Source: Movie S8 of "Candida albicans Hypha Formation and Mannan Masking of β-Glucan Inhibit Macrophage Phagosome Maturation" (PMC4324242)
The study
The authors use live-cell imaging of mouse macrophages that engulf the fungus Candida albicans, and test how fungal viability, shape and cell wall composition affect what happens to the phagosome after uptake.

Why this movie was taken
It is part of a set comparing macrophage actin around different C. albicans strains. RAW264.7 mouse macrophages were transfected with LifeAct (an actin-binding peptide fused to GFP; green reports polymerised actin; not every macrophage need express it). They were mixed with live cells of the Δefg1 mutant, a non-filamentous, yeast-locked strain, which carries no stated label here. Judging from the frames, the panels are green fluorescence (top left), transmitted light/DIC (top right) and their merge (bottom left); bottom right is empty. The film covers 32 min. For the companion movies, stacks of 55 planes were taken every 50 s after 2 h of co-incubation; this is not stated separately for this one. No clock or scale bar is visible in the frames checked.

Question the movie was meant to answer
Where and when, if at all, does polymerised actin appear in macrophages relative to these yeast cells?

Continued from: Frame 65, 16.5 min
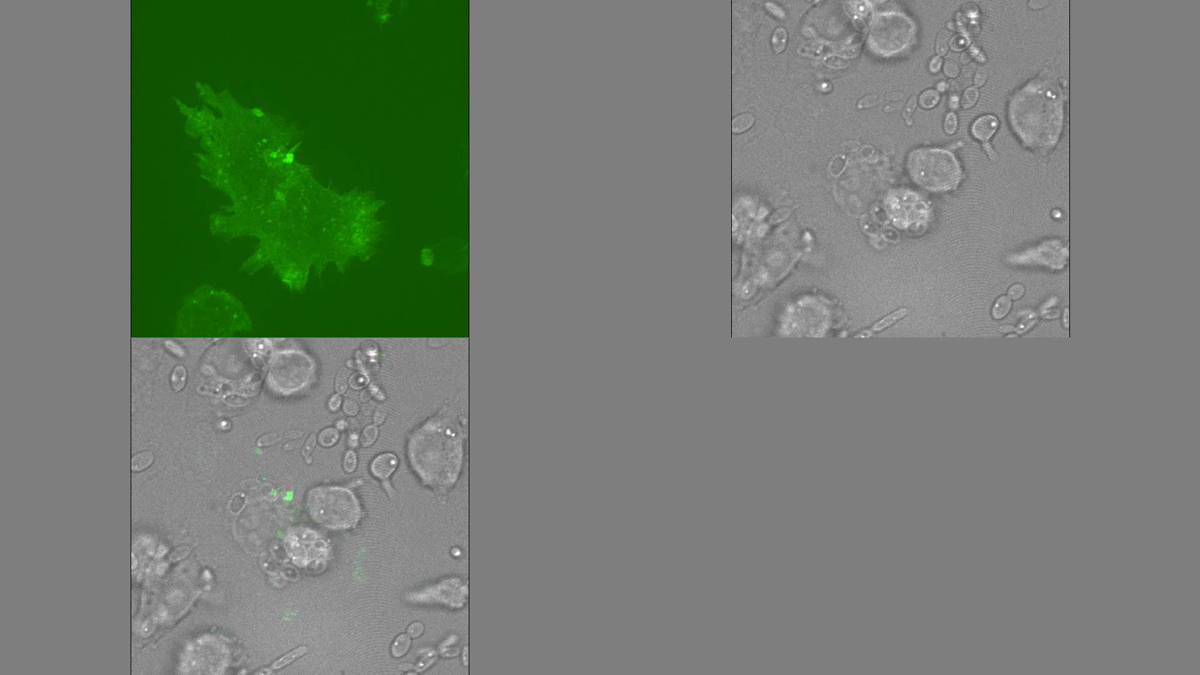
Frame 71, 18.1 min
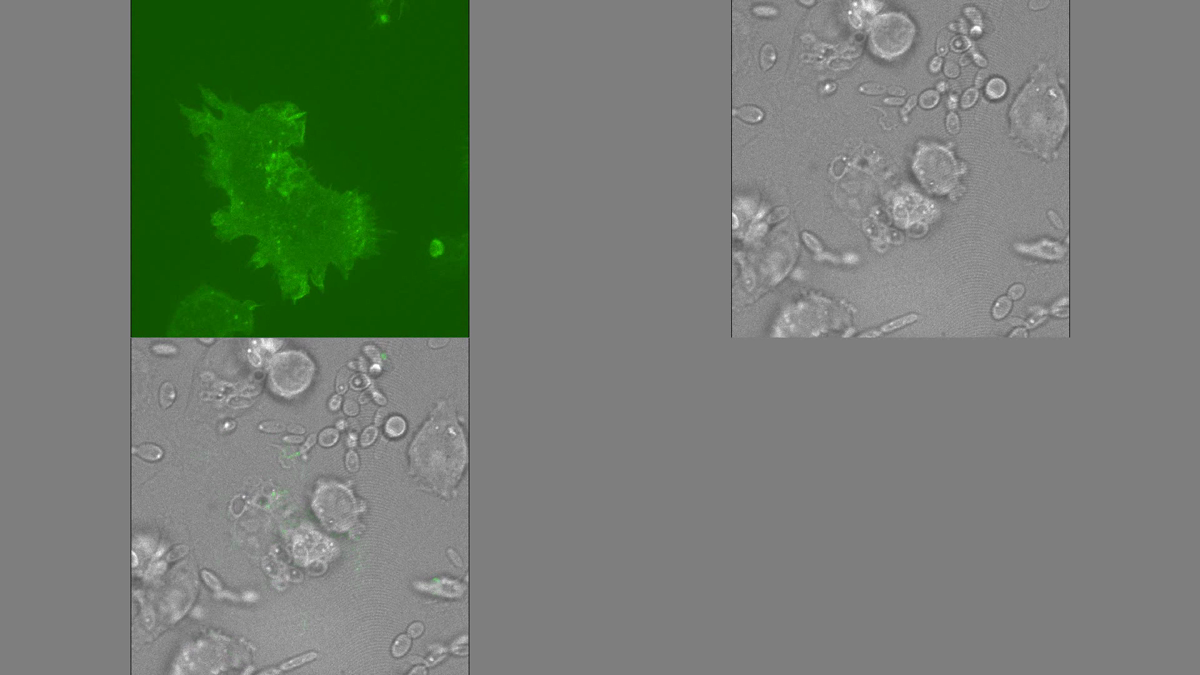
The labelled macrophage is shifting actin assembly from its flank knot into a new protrusion toward the nearby yeast chain. The knot disperses by 17.0 min and is replaced by small, changing loops that become a lacy cluster by 18.1 min. This fits renewed ruffling, perhaps with macropinocytic cups; no loop clearly encloses a yeast. Above it, a broad lobe spreads by 17.5 min, then develops bright, curled edge folds, as if Arp2/3-driven advance gives way to upfolding. The folds lie just below the yeast chain, without a cup around it. The oval outline remains uncoated.

The separate dim macrophage holds its actin collar on the budding yeast and strengthens it. The collar rounds up by 17.0 min, looks faintly hollow by 18.1 min, and keeps the same distance from the bud's tip while the whole assembly shifts, so the cup is holding its place instead of advancing. Behind it the macrophage narrows around an oval, yeast-sized outline, probably the engulfed mother cell. Sustained turnover of branched actin would explain a collar that outlasts the ruffles here.

The weak expresser flattens and extends a short spike, while the rounded, unlabelled macrophage becomes scalloped, perhaps by blebbing or ruffling.

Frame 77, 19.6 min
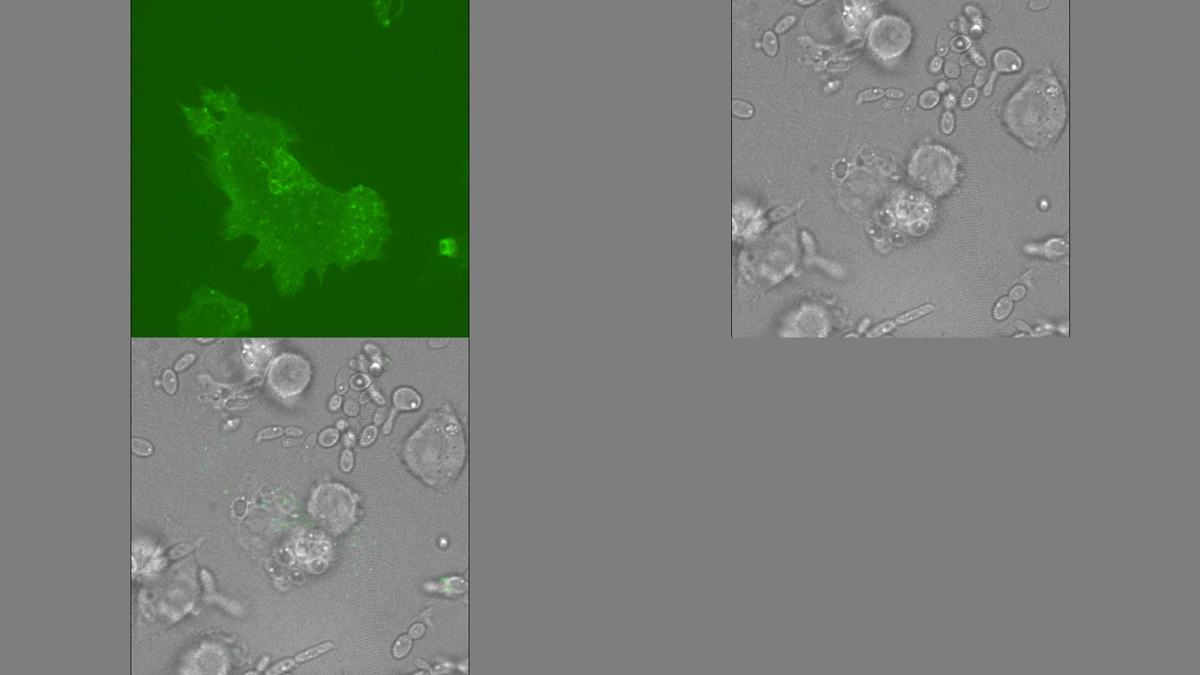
The labelled macrophage is withdrawing its lobe toward the yeast chain while keeping actin active at its flank. The lobe's edge folds collapse into a bright clump by 18.6 min, and by 19.6 min the lobe has receded, leaving the chain free, so this was ruffling and not uptake. The flank cluster instead tightens into a basket of folds with a small loop. Repeated Arp2/3 assembly probably renews it, with no clear yeast inside. The lower margin trades its spiky edge for a rounded lobe with scattered puncta, and the oval outline stays uncoated.

The dim macrophage's collar brightens to about twice its 17.0 min level and squares off by 19.1 min, then shows two bars across the neck of the budding yeast, as a ring seen side-on. The mother cell's oval outline lies on the macrophage side and the bud still projects on the other, so uptake remains half complete.

A round yeast near the chain reveals a long neck within about a minute, too fast for growth, so it probably tilted into view. The weak expresser contracts.

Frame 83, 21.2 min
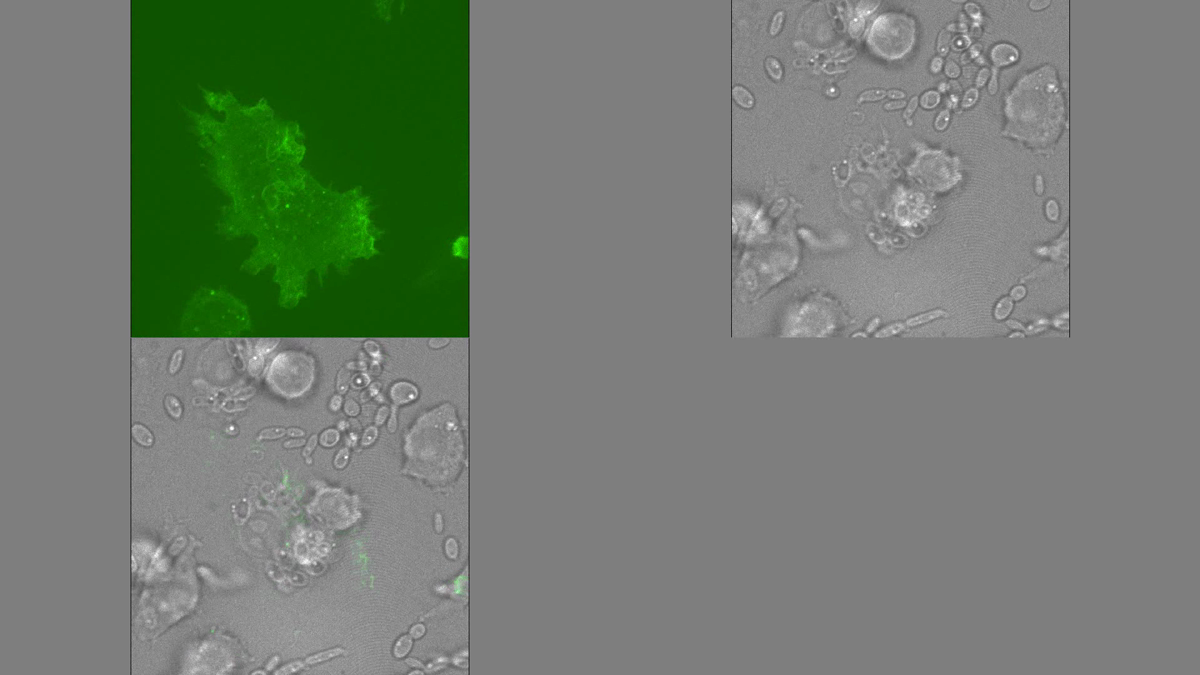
The labelled macrophage is running two separate centres of actin assembly, neither with a yeast visibly enclosed. Its flank basket loosens by 20.1 min and splits by 20.6 min into a rounded loop at the margin and a bright knot deeper in. By 21.2 min the loop is a lacy fold and the knot has opened into a hollow ring, probably a circular ruffle on the upper surface. The far lobe loses its smooth edge as its scattered puncta give way to a spiky actin band. It also shortens, so Arp2/3-driven ruffling may be folding the edge back as myosin pulls it in. The merge shows no yeast there.

The dim macrophage's collar persists on the half-engulfed budding yeast. Its bars thicken into a bracket as the assembly turns and moves partly out of view, and the bud still projects beyond it. The same macrophage also spreads a thin, faint sheet toward a second, free budding pair lying beside it, without a cup there yet.

A fungal body touching an unlabelled macrophage is revealed as a chain at 20.6 min, then blurs again. It is swinging through focus, not growing.

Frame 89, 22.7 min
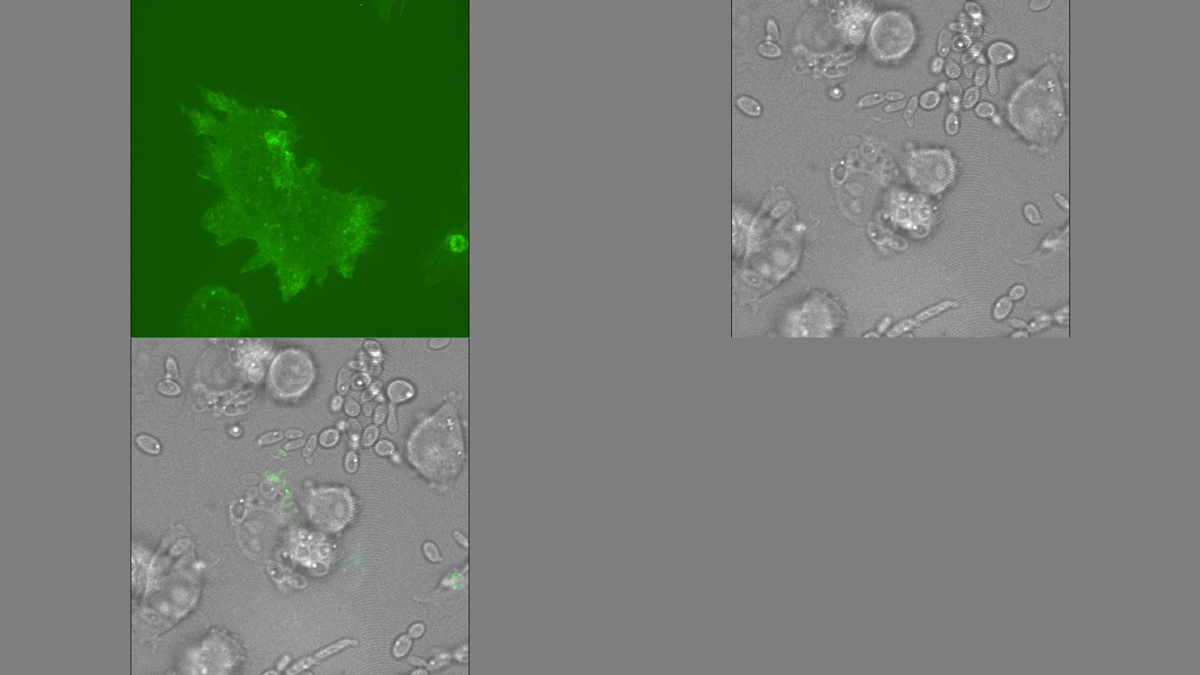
The dim macrophage's collar now turns enough to show itself as an actin ring. The bracket opens into an arc by 21.7 min, and by 22.7 min LifeAct surrounds a dark centre, the brightest circle being about a yeast's width across, with faint signal from the spreading macrophage around it. Companion movies of hyphae show the same pair of views, bars from the side and rings end-on, for actin cuffs around fungal cells. The collar has lasted about 7.5 min, far longer than the ruffles here, so sustained Arp2/3 assembly on a stalled cup is likely. The wall inside the ring is not resolved because the yeast lies out of focus.

The labelled macrophage keeps recycling its folds: the deep hollow ring shrinks by 21.7 min and is gone by 22.2 min, as expected of a circular ruffle, while flank folds condense into a bright clump. The far lobe's actin band disperses into puncta and fine spikes. The oval outline stays uncoated.

A yeast comes into focus between the yeast chain and an unlabelled macrophage, touching it without visible engulfment. The fungal chain beside another unlabelled macrophage leaves view; uptake cannot be judged.

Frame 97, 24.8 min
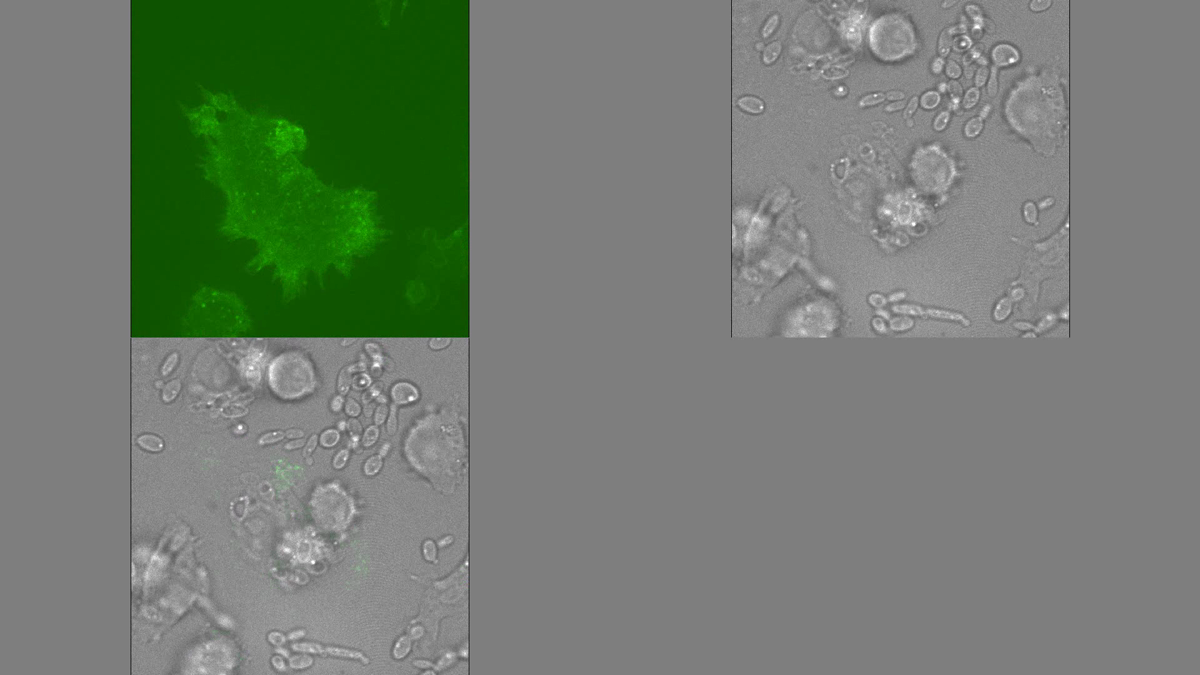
The dim macrophage takes down its long-lived actin collar abruptly and spreads, probably completing its first uptake, and at once starts on a second yeast. The collar is bright at 23.0 min and reduced to a faint, broad LifeAct signal by 23.5 min as the tapered cell flattens into a thin, ragged-edged sheet, and the bud no longer projects. After about 8 min at the neck, the rim may have moved on over the bud; in Dictyostelium, neck actin can likewise disassemble suddenly before uptake resumes (PMC3022777). Loss or tilting of the bud out of view is not excluded. By 24.8 min a new, fainter actin ring surrounds the bud of the second budding pair, which the spreading sheet has just reached. This is a different site, several yeast lengths away, and the early stage of a cup.

The labelled macrophage's flank clump splits by 23.5 min, forms a small hollow loop at the margin by 23.7 min and becomes a lacy, rounded lobe by 24.8 min. This is another rapid ruffle, near the yeast chain but enclosing none. Its side opposite the flank also draws in its lobes.

The rounded, unlabelled macrophage grows a spikier outline, and a fungal chain swings into view beside another unlabelled macrophage without visible uptake.

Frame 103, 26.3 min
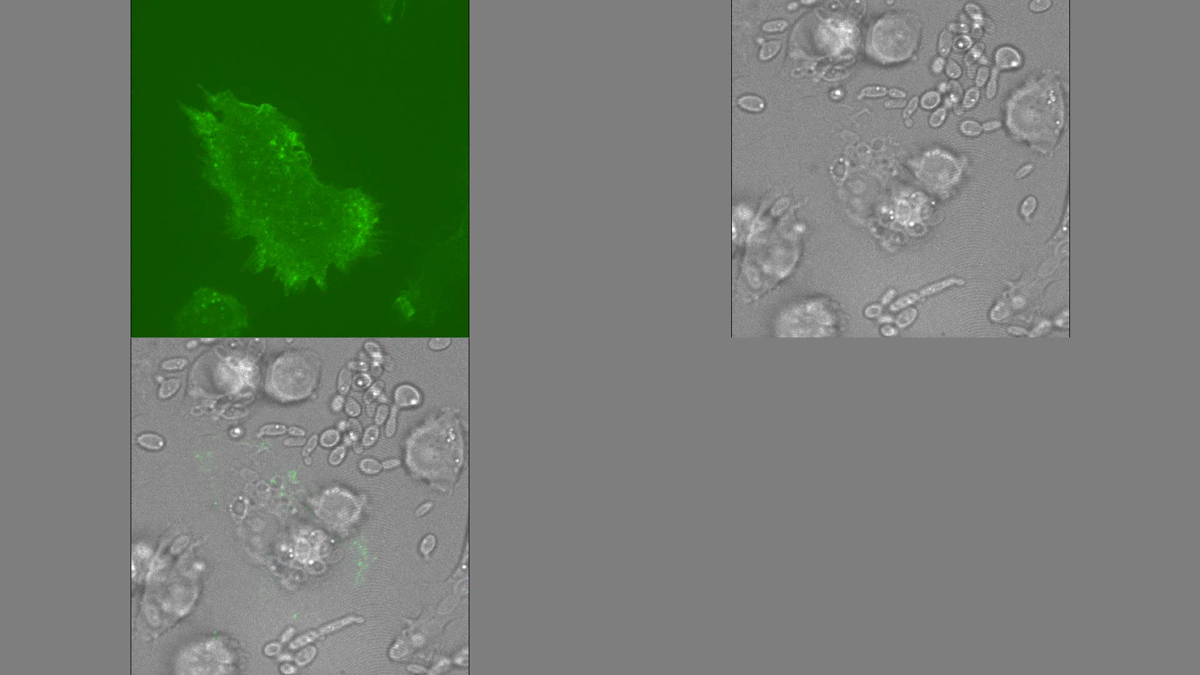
The dim macrophage is engulfing the second budding yeast, and its actin collar advances along the prey from bud to mother. The ring around the bud at 24.8 min has become two patches at the mother-bud neck by 25.3 min and a bright bar across the neck by 25.8 min. By 26.3 min it has moved over the near part of the mother cell, leaving the bud behind it with little LifeAct. Arp2/3 assembly is thus probably concentrated at the advancing rim while actin breaks down behind it, and this cup passes the neck within about a minute, unlike the earlier collar. Transmitted light shows both yeast walls within the spreading sheet and under the collar, so the link between actin and prey is direct.

In the labelled macrophage, the flank lobe collapses into small loops by 25.8 min, then scatters into puncta and thin curls by 26.3 min, another ruffle turning over. Next to it, the notch beside the upper corner fills with a smooth sheet whose thin, actin-rich edge approaches the yeast chain, as expected of a lamellipodium. It forms no cup yet. The far lobe's actin band strengthens again with no yeast evident, and the oval outline still gains no coat.

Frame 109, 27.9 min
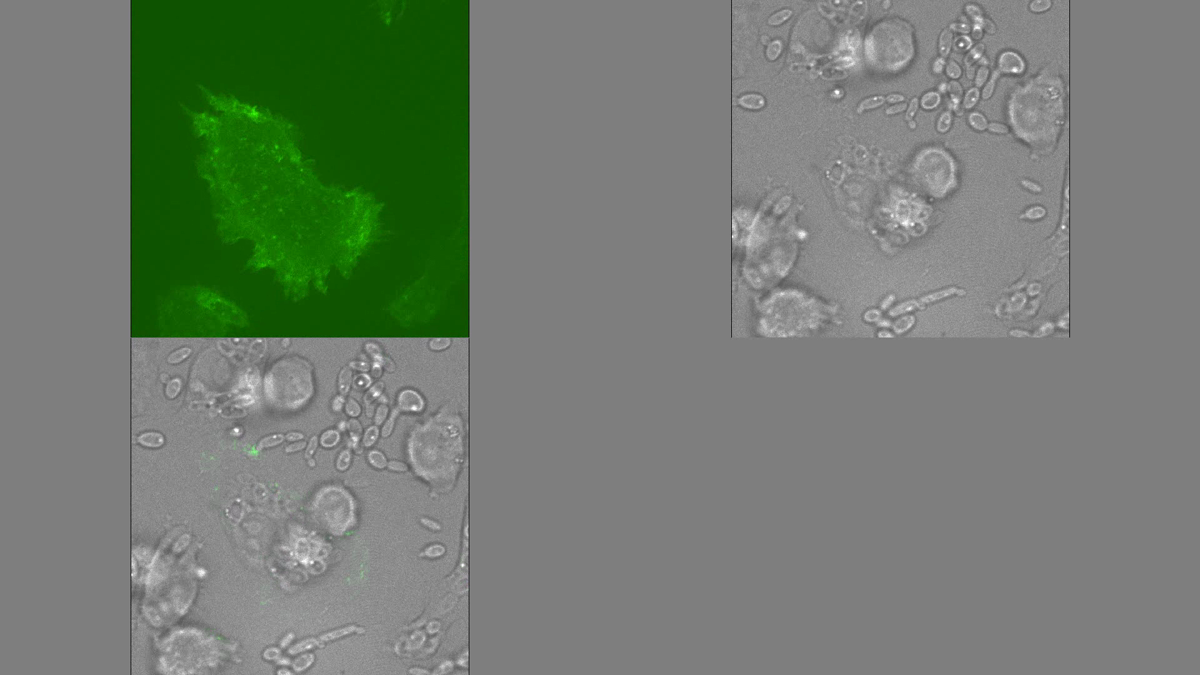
The dim macrophage completes the visible stages of engulfing the second budding yeast, and the actin coat then disappears. By 26.8 min the collar has reached the far half of the mother cell, with an arch over its end; by 27.4 min it is fading beyond that end, and by 27.9 min only diffuse LifeAct remains. Transmitted light now shows bud and mother clustered inside the macrophage's spread outline, already shifted inward, with no distinct actin rim. From the first ring to loss of the coat takes about 3 min, so actin here marks the cup and leaves as it closes. Focus loss is unlikely to explain this, because both yeast stay in focus while their coat goes. Membrane sealing itself is not resolved.

The labelled macrophage's smooth upper sheet thickens into a folded band, and by 27.9 min a bright focus meets the end of the yeast chain. This is probably upfolding at or near contact, with no cup yet. Its flank folds are reduced to small curls, and the oval outline remains uncoated.

The weak expresser spreads around an off-centre actin patch with no yeast resolved inside, while the pointed unlabelled macrophage rounds up.

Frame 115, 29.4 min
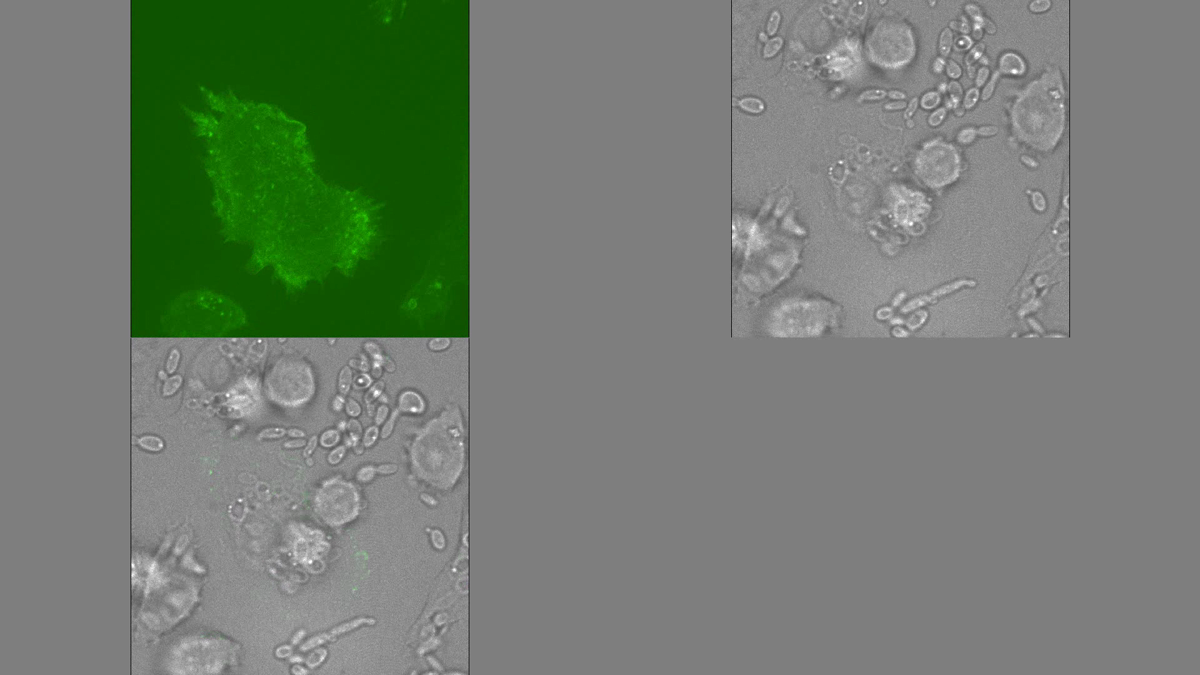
The labelled macrophage drops its actin focus at the yeast chain, so that contact did not become a cup. The focus fades by 28.4 min and is gone by 28.9 min, leaving the chain free. By 29.4 min the same edge is a smooth sheet with a thin, actin-rich rim, suggesting Arp2/3-driven lamellipodial advance has resumed after upfolding. Flank actin stays in puncta, small curls and spikes with no yeast enclosed, and the oval outline remains uncoated.

The dim macrophage draws the engulfed mother-bud pair farther inward, by about one cell length since contact, with no actin coat around either yeast. Brief local actin appears nearby: a small spot at the mother's edge by 28.9 min, then by 29.4 min a focus against the bud and a small ring at the cell margin. The ring is narrower than a yeast, so a podosome or small ruffle is likely, and the foci cover too little of the yeast to be a renewed coat.

The rounded, unlabelled macrophage stretches toward a budding pair by 28.4 min, then turns scalloped as the pair comes to abut it. It may be probing or tugging the pair, but drift is possible and no engulfment is visible.

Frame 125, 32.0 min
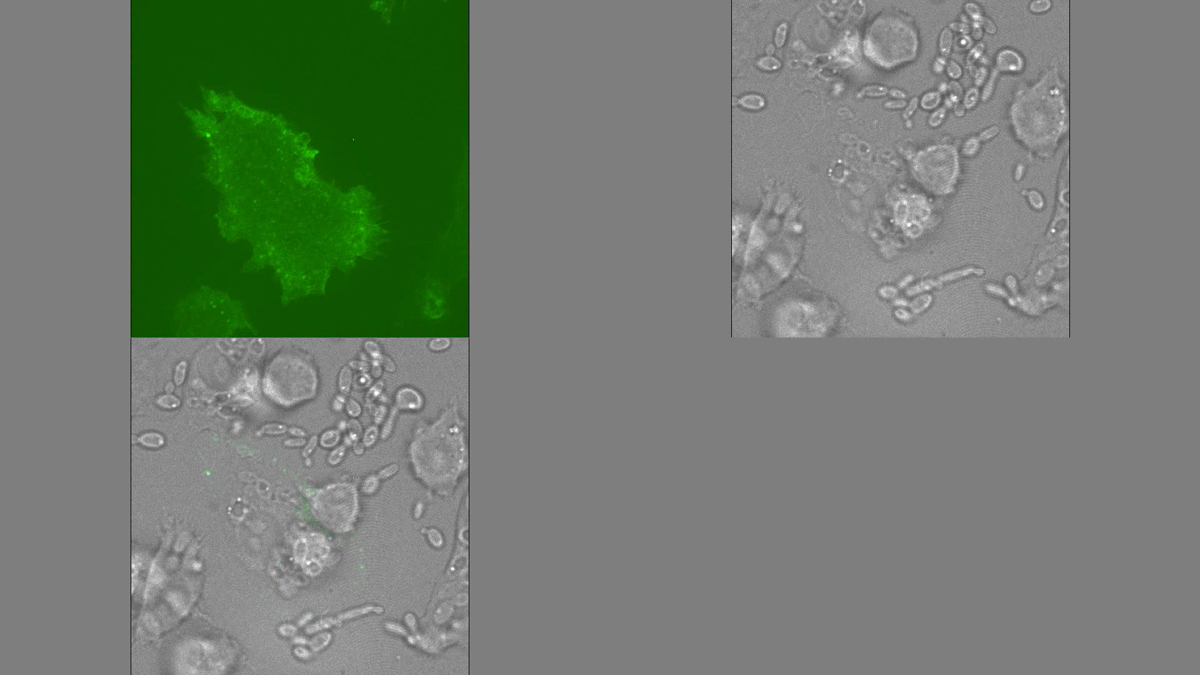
The labelled macrophage ends the film still cycling actin through its surface folds. The smooth upper sheet buckles at the notch beside the rounded, unlabelled macrophage. A bright focus appears there by 29.9 min, spreads into ragged folds by 30.7 min and remains as a bright, spiky edge at 32.0 min. As with earlier flank ruffles, Arp2/3-driven advance has probably turned into upfolding, and no yeast is enclosed.

Over this cell's centre, several rounded, yeast-sized outlines lie near the older oval one. They could be yeast or vacuoles, and none has an actin rim.

The dim macrophage has drawn its engulfed mother-bud pair inward by about two cell lengths, and both yeast stay uncoated in focus apart from a brief patch between them at about 30.5 min. Meanwhile an elongated fungal chain swings against its outer margin. LifeAct gathers there by 31.5 min and forms a bright, hollow bracket over the chain by 32.0 min, probably the start of another cup. Within this one cell, actin is therefore strong at the new contact and absent from the yeast taken in about 4 min earlier.

